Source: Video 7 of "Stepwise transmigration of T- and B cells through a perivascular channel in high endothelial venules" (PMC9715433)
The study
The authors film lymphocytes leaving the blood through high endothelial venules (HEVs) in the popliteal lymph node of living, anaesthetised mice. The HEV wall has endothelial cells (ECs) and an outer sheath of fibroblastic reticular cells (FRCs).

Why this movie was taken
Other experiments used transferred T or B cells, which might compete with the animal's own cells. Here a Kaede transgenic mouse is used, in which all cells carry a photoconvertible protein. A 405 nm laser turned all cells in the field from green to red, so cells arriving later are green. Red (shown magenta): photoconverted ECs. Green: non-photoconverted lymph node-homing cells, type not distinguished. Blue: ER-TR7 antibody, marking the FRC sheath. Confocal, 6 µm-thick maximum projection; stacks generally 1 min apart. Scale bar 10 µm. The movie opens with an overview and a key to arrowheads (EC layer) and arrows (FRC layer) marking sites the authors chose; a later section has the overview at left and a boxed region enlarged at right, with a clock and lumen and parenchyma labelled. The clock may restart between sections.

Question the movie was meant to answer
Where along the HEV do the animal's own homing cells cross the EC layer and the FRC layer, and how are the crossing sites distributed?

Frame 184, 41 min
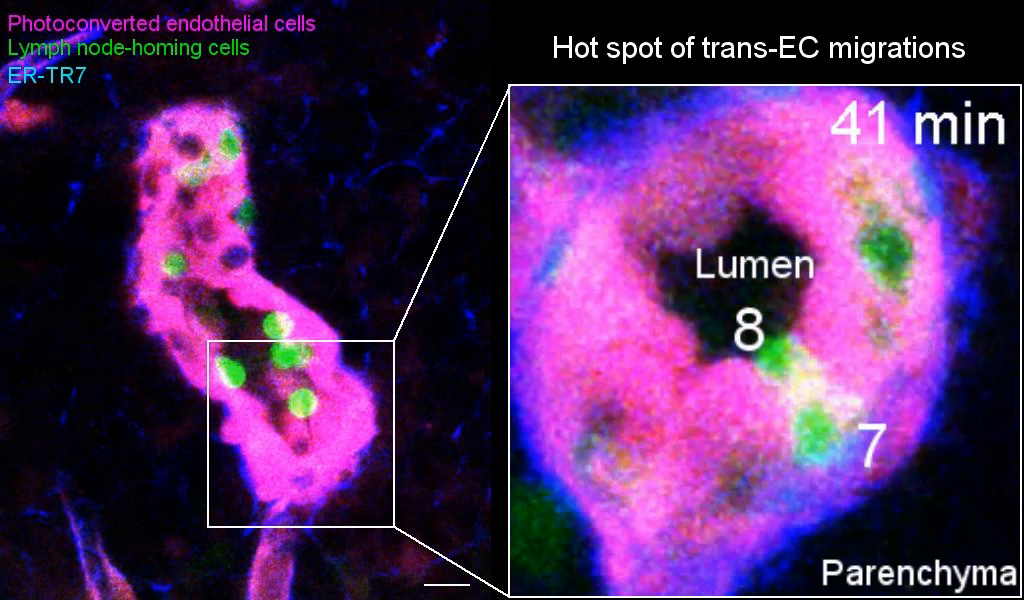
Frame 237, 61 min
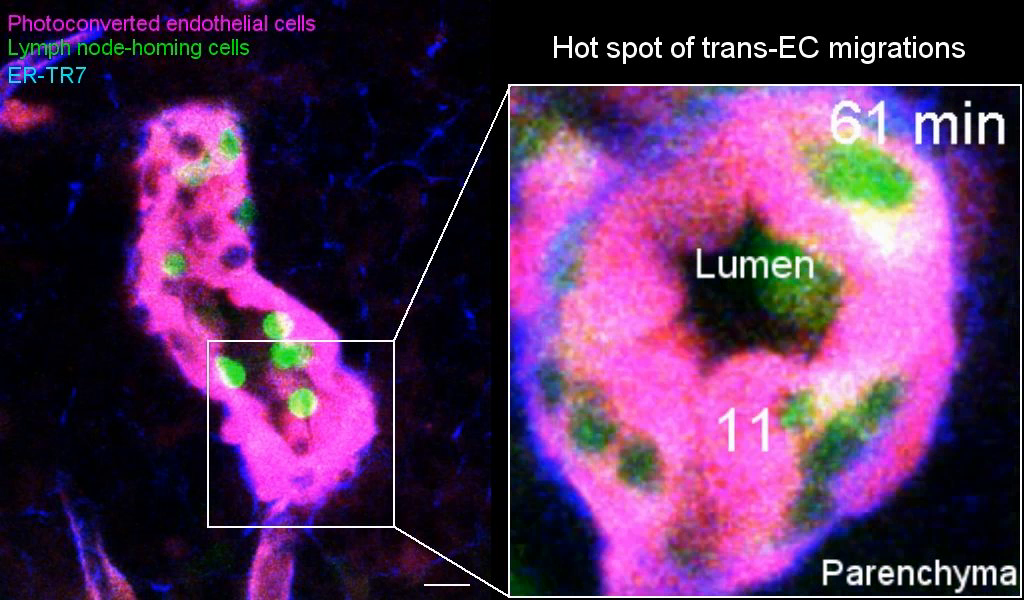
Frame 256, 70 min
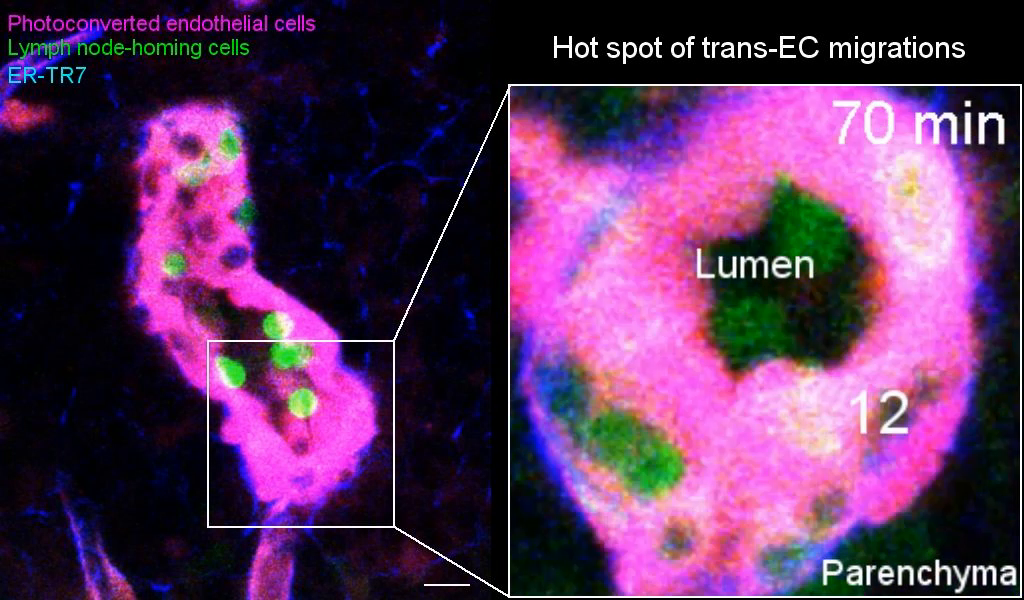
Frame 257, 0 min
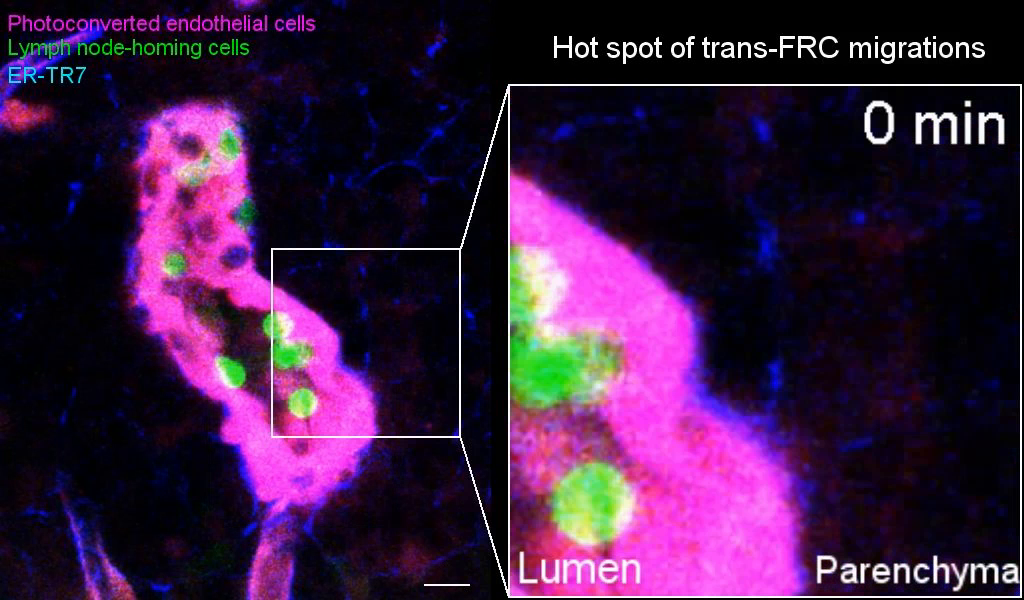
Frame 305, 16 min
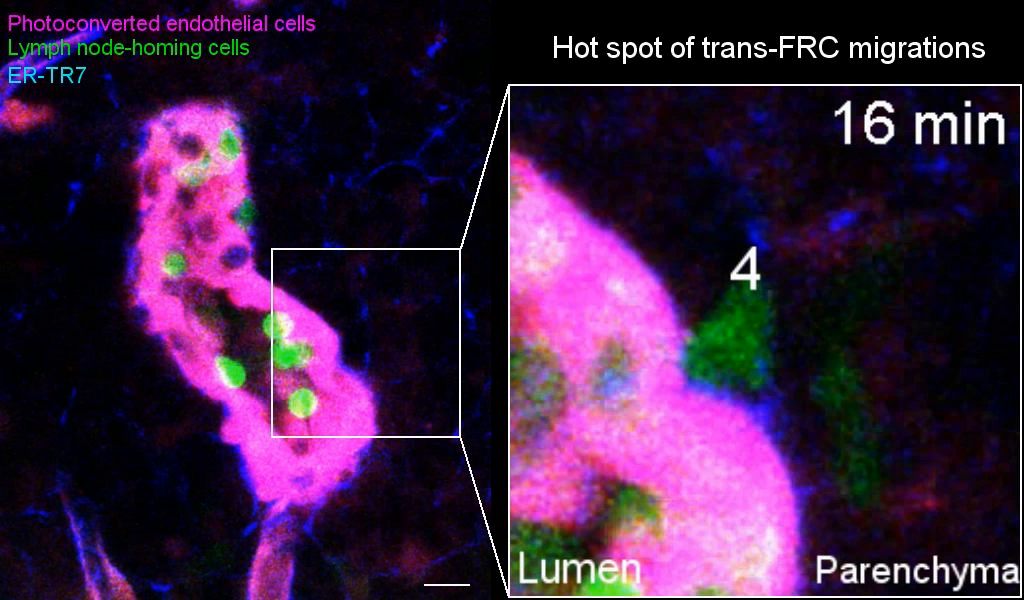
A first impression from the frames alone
Entry and exit lulls overlap in time at two separate barriers. Seen: numbered entries stop after cell 6 (about 26 min) until cell 7 reaches the edge at 37-39 min. Numbered exits stop after cell 7 (about 26-27 min) until cell 8 at about 42 min. Homing cells stay in the lumen and wall during this time, and an unnumbered cell presses on the entry corner at 27-30 min without a clear crossing. Inference: if both enlargements share one clock, two distant sites pause and restart nearly together. A transit delay from entry to exit would predict an offset, so a vessel-wide factor is worth considering, such as flow, wall tension, supply or chemokine state. A shared focus shift could produce the same result.

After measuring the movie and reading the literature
Paired crossing lull, no evidence it is shared
Two chosen crossing sites on one lymph-node vessel went quiet over nearly the same quarter hour, but another exit site was in use during those minutes, the imaging changed as the lull began, and such gaps are ordinary for so few crossings.

What cannot be tested here comes first: without raw z-stacks or a flow signal, the cause of the lull is inferred. The evidence is one lull on one vessel.

Lymphocytes leave a high endothelial venule through endothelium and then a reticular-cell sheath. The reader saw one numbered entry corner and one numbered exit notch fall silent together and suspected a vessel-wide factor.

The lull is there. The enlargements share one clock. Numbered entries stop from 26 to about 40.5 min, numbered exits from 25 to about 41.5 min.

The vessel-wide reading is not supported. At the authors' lower exit spot cells were at the sheath in three episodes between 28 and 43 min. Green signal there rose at 27 min and stayed up to 50 min, so it was not special to the lull, but it was not paused. One unnumbered cell entered the wall at the left corner at 32-33 min, and the amount of green in the vessel was unchanged. Single crossings are read by eye in a thin slab and could be movement in depth. A partial slowdown is not excluded.

The coincidence is weak. Gaps as long as the longest seen arise in 59% (12 entries) and 28% (8 exits) of random trials. The overlap has p of 0.04-0.05, or 0.10-0.16 with entry timed by first contact, before allowing for choice after viewing. Binned and lagged tests show no link. By my reading Fig S9B holds 17 entry and 17 exit hot spots; the pair holds 12 of 67 and 8 of 74 hot-spot crossings. These tests have little power and do not prove randomness.

Some measurements lean the other way. Notch signal in the lull is the lowest of all 61 time shifts, and notch and lower spot are anticorrelated (r=-0.32, p=0.016), both chosen after viewing. This leaves a small chance of a shift of exit route.

There is also an imaging warning. Background red falls sharply at 25-26 min in all three sections, the vessel looks smaller, and red structure changes again near 38 min, less clearly in the entry view. Gain and depth cannot be told apart; some crossings may have been lost.

The paper prints the times in Fig S9C-D without discussing the gaps in the passages read; the review history has nothing on them. Five other movies are selected clips and cannot test it. Pocket retention in venules and wide dwell times already predict irregular local timing.

Verdict: real gaps, no evidence of a shared pause.

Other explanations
1. Acquisition, display or depth change (about 15% as main cause, possible contributor otherwise). For: red step at 25-26 min in 3 of 3 sections and a change near 38 min, roughly bracketing the lull; smaller apparent vessel. Against: cells 6 and 7 are followed across the first step; exits at the lower spot are seen in the same plane as the notch; red stays low after crossings resume; frame-to-frame similarity is ordinary. Gain and depth cannot be separated without raw stacks.
2. Vessel-wide pause from flow, tension, supply or chemokine (about 5%). For: overlap on one clock. Against: lower FRC spot in use (3 episodes), 1 left EC crossing, green in vessel unchanged. A partial slowdown is not excluded: the ring signal is slightly lower than the rest (0.081 vs 0.107), though that average is raised by a late increase.
3. Exit route shifts from right notch to lower spot (about 10%). For: notch and lower signals are anticorrelated, r=-0.32, circular-shift p=0.016 (1 of 61). Against: post hoc; lower-spot window level is not unusual (18% of shifts as high); both spots are used in 41-50 min, so no clean alternation; late onset could be arrival delay of green cells.

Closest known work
Nearest opened: PMC9715433 (the source): same vessel and sites, crossing times printed, places analysed, pauses not discussed. PMC6581778 (opened passages): intravital HEV imaging; some cells stay in endothelial pockets for many minutes, often several together; no paired entry/exit lulls in passages read. PMC10407253 (opened passages): a first neutrophil wave promotes adhesion of a second near the same regions in vitro; local history, different cell and system. PMC9827561, PMC8437435: abstracts only. Four searches gave no report of synchronous lulls. Left as new: nothing established; only an untested single-vessel hint of exit-route shift.

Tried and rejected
Separate clocks: zero offset found. Repeated frames: holds are annotation freezes; 61, 71 and 51 distinct time points in 1-min steps. Missing time at 25-26 or 37-38: no unusual change. Supply failure in lumen/wall: green area unchanged. Transit-delay link: lagged correlation p=0.38. Claim that the lower spot was active specially in the lull: dropped, since it stays active to 50 min. Single unnumbered crossings were judged by eye in a 6 µm slab; depth movement can mimic them.

